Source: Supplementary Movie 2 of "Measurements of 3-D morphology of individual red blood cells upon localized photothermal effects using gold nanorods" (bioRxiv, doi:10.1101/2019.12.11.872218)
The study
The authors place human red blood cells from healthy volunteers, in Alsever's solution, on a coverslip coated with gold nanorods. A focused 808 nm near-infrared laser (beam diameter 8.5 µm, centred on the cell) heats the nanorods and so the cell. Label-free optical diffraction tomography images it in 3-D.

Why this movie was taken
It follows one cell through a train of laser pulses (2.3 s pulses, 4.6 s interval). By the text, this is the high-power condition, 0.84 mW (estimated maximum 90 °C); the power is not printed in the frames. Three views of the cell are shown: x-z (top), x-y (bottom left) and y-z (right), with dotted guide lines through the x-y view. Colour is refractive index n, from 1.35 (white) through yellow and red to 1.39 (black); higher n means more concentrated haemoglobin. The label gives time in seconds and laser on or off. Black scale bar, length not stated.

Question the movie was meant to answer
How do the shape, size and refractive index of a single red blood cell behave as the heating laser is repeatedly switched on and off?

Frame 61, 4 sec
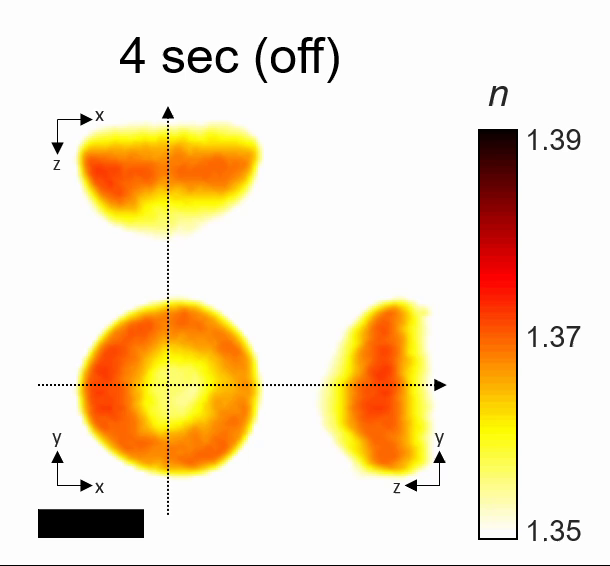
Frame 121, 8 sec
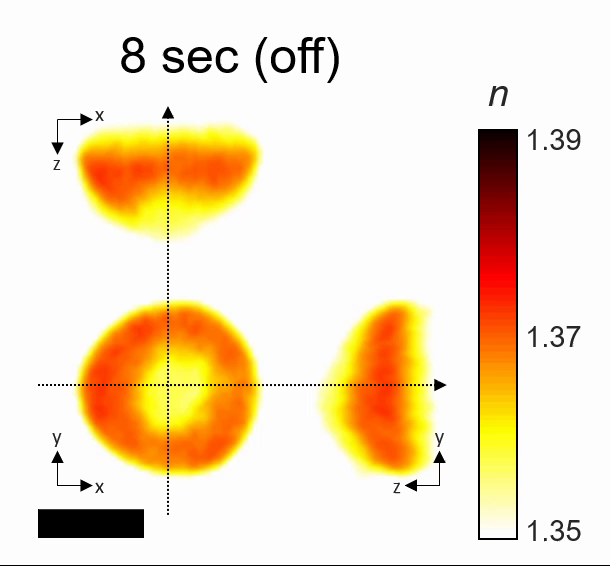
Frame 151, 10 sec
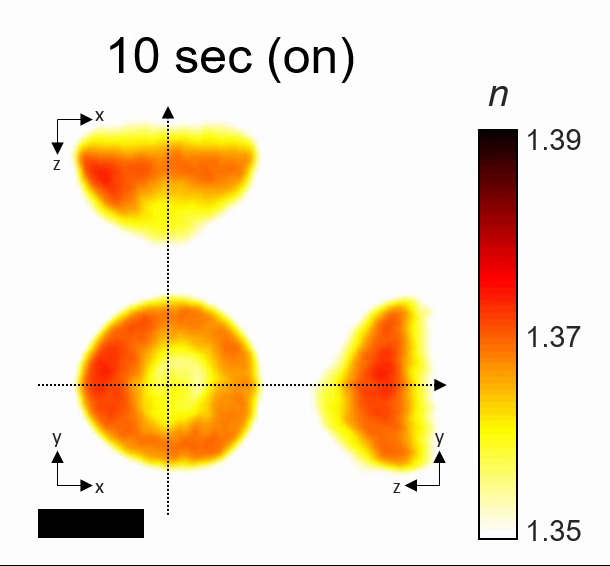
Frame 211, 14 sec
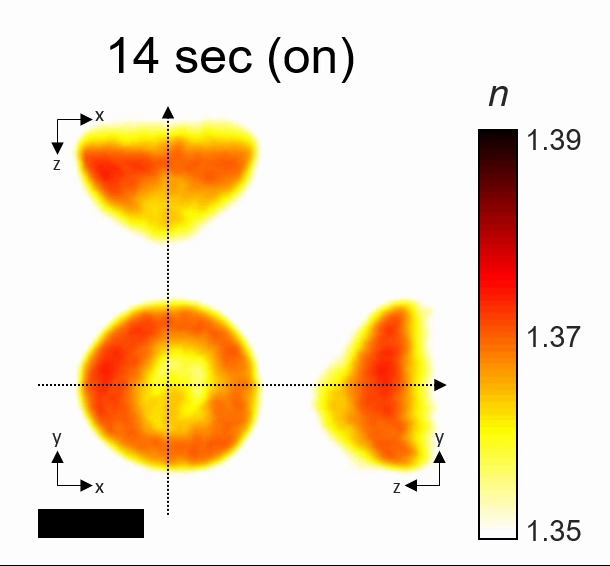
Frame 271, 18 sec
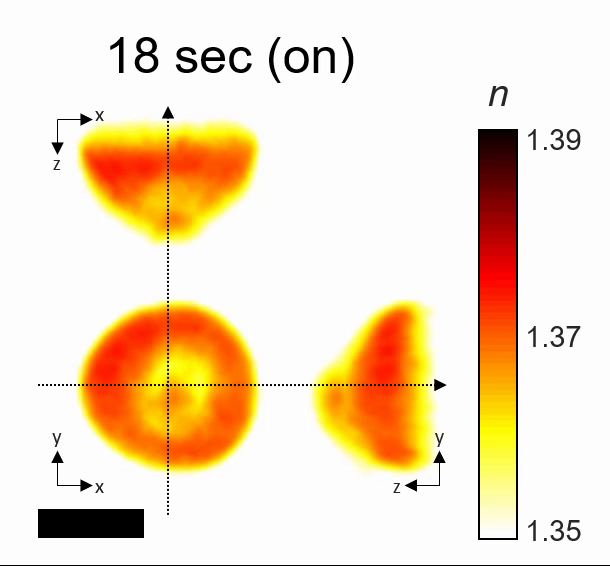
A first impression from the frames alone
A compact haemoglobin-dense core forms in the emptied centre of the cell and survives laser-off. Seen: the centre is pale until 12 s. A distinct focus appears at the dome tip at 14 s (laser on), is clearer at 16 s (off) and strongest at 18 s (on), with a paler zone between it and the rim. It appears at matching positions in all three views, so it is not just overlapping rim. Established: soluble haemoglobin should even out between connected regions within seconds, and warming lowers index. Inference: the core is either thicker cytoplasm held by permanently bent membrane (a heat-made target-cell shape), or locally immobile, denaturing haemoglobin. Sub-lytic, pulse-by-pulse creation of such a core is not mentioned in the background. It is one cell, and thickness below axial resolution can mimic concentration.

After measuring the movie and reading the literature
Heated red cell gains a central dense-looking spot
In the one repeatedly heated red blood cell shown (1 of 1, in 2 of 10 images), a small high-index spot appears at the tip of the dome, but it is no denser than the cell's rim, and simulated cups with perfectly even haemoglobin can show a similar spot, so a haemoglobin core is not shown.

The tests that could settle the cause of this spot cannot be run: no raw tomogram slices, haemoglobin spectra, mobility data or later time points are available. What follows concerns one cell.

In that cell, heated in pulses, a small spot of higher refractive index appears late at the tip of the dome. It is real in the reconstruction. In x-y nothing stands out by more than 0.0002 until 12 s; 14 s is marginal; at 16 s (laser off) and 18 s (on) a distinct peak stands 0.0023 and 0.0035 above its surroundings. The views are projections of one volume, and the peak has matching coordinates and index in all three, so overlapping rim is excluded. It is clear in 2 of 10 reconstructions, and persistence with the laser off rests on one image.

Two facts argue against a special haemoglobin core. The centre is not emptied: it is pale from the start and fills, from 1.354 to 1.367. And the spot stays below the rim (1.368 against 1.371), so nothing shows haemoglobin more concentrated than elsewhere. The mild 0.48 mW cell also has a central spot, faint before its first pulse and growing with later ones. Its index is lower but its prominence is larger, and it was measured in one view only, so I do not claim that it is the same feature.

Tomography lacks a cone of spatial frequencies, which the authors patch with a non-negativity iteration. In simulated cells of uniform index without a central bump, 12 of 15 symmetric or shifted shapes gave a peak of at least 0.0023, but only 1 of 11 lopsided ones did, and none reached 0.0035. In a deep, narrow, lopsided cup, thickening the tip at constant depth raised the peak from 0 to 0.0016 to 0.0030. That resembles the movie, where the dome was already deep at 10 s and the focus followed as the tip filled. Deepening alone is therefore not the trigger. The best simulated tips are also somewhat denser than the real one.

I favour smooth tip thickening in a dehydrating cup, as rendered by limited-angle tomography (about 65%). A genuine target-like lump remains possible (25%); denatured, immobile haemoglobin has no specific support (7%).

The paper cites this movie for irreversible change and plots whole-cell values. It describes crescent shapes but no focus, and Fig. 2b shows none. Haemoglobin inclusions after 30 minutes of mild heating are known from stained smears. I found no printed description of this spot.

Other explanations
1) Genuine target-like bump of cytoplasm held by permanently bent membrane, about 25%. For: it appears after the dome has formed, persists in one laser-off image, and reaches 35e-4, above every lopsided bump-free simulation. Simulated bumps also give a spot, and do so even under plain blur (36-38e-4). Against: bump-free uniform cups can come close (30e-4). Not excluded.

2) Immobile or denaturing haemoglobin, about 7%. For: estimated 90 °C; the paper invokes denaturation as a hypothesis. Against: index never exceeds the rim. Untested: no absorption, Raman, mobility or late time points.

3) Rim overlap in projection: excluded by matching coordinates in three projections.

4) Random noise, codec or colour scale, about 3%: 23-35e-4 against at most 2e-4 earlier in the same x-y view; not excluded at 14 s.

5) Warm-water or thermal-lens index change: should follow laser state, but the focus is present with the laser off at 16 s. Unlikely as sole cause.

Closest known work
Nearest: the source preprint 10.1101/2019.12.11.872218 (opened): same cell, same irreversible dehydration and crescent shape. Left as new: only the late tip focus in 1 cell.

PMC3231191 (opened, relevant passages): Heinz bodies increase in normal red cells after 30 min of mild heating above 37 °C. Same: heat and focal haemoglobin inclusions. Differs: minutes not seconds, chemically developed and stained smears, no index image.

PMC10288613 (opened, relevant passages): holotomography of drug- or peroxide-treated red cells changing shape, including transient stomatocytes. Same: label-free index tomography of shape change. Differs: no heat; no central focus in the passages read.

PMC10959403 (opened, relevant passages): ODT thermometry of gold nanorods. Same heating and imaging principle; no red-cell heating in the passages read.

PMC6474605 (not opened): model of stomatocyte-discocyte-echinocyte shapes.

Searches found no description of this focus. Target cells as a shape are established knowledge.

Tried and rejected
Noise: rejected at 16 and 18 s, not at 14 s. Rim overlap: rejected by coordinates. High-power-only effect: weakened by Movie 1's central spot, though that may be a different feature. Deepening of the dome as trigger: my earlier reading, dropped because the tip was already at row 239 at 10 s without a focus. Ordinary axial blur: gives no spot without a bump. First simulation used too high a contrast and only symmetric shapes; repeated at matched rim index and with lopsided shapes, where the effect shrank. First colour-bar calibration caught axis lettering; its numbers are not used. One paper opened by mistake was irrelevant. Not run: wave-optics simulation with Rytov errors, fit to the real tomogram (no raw data).

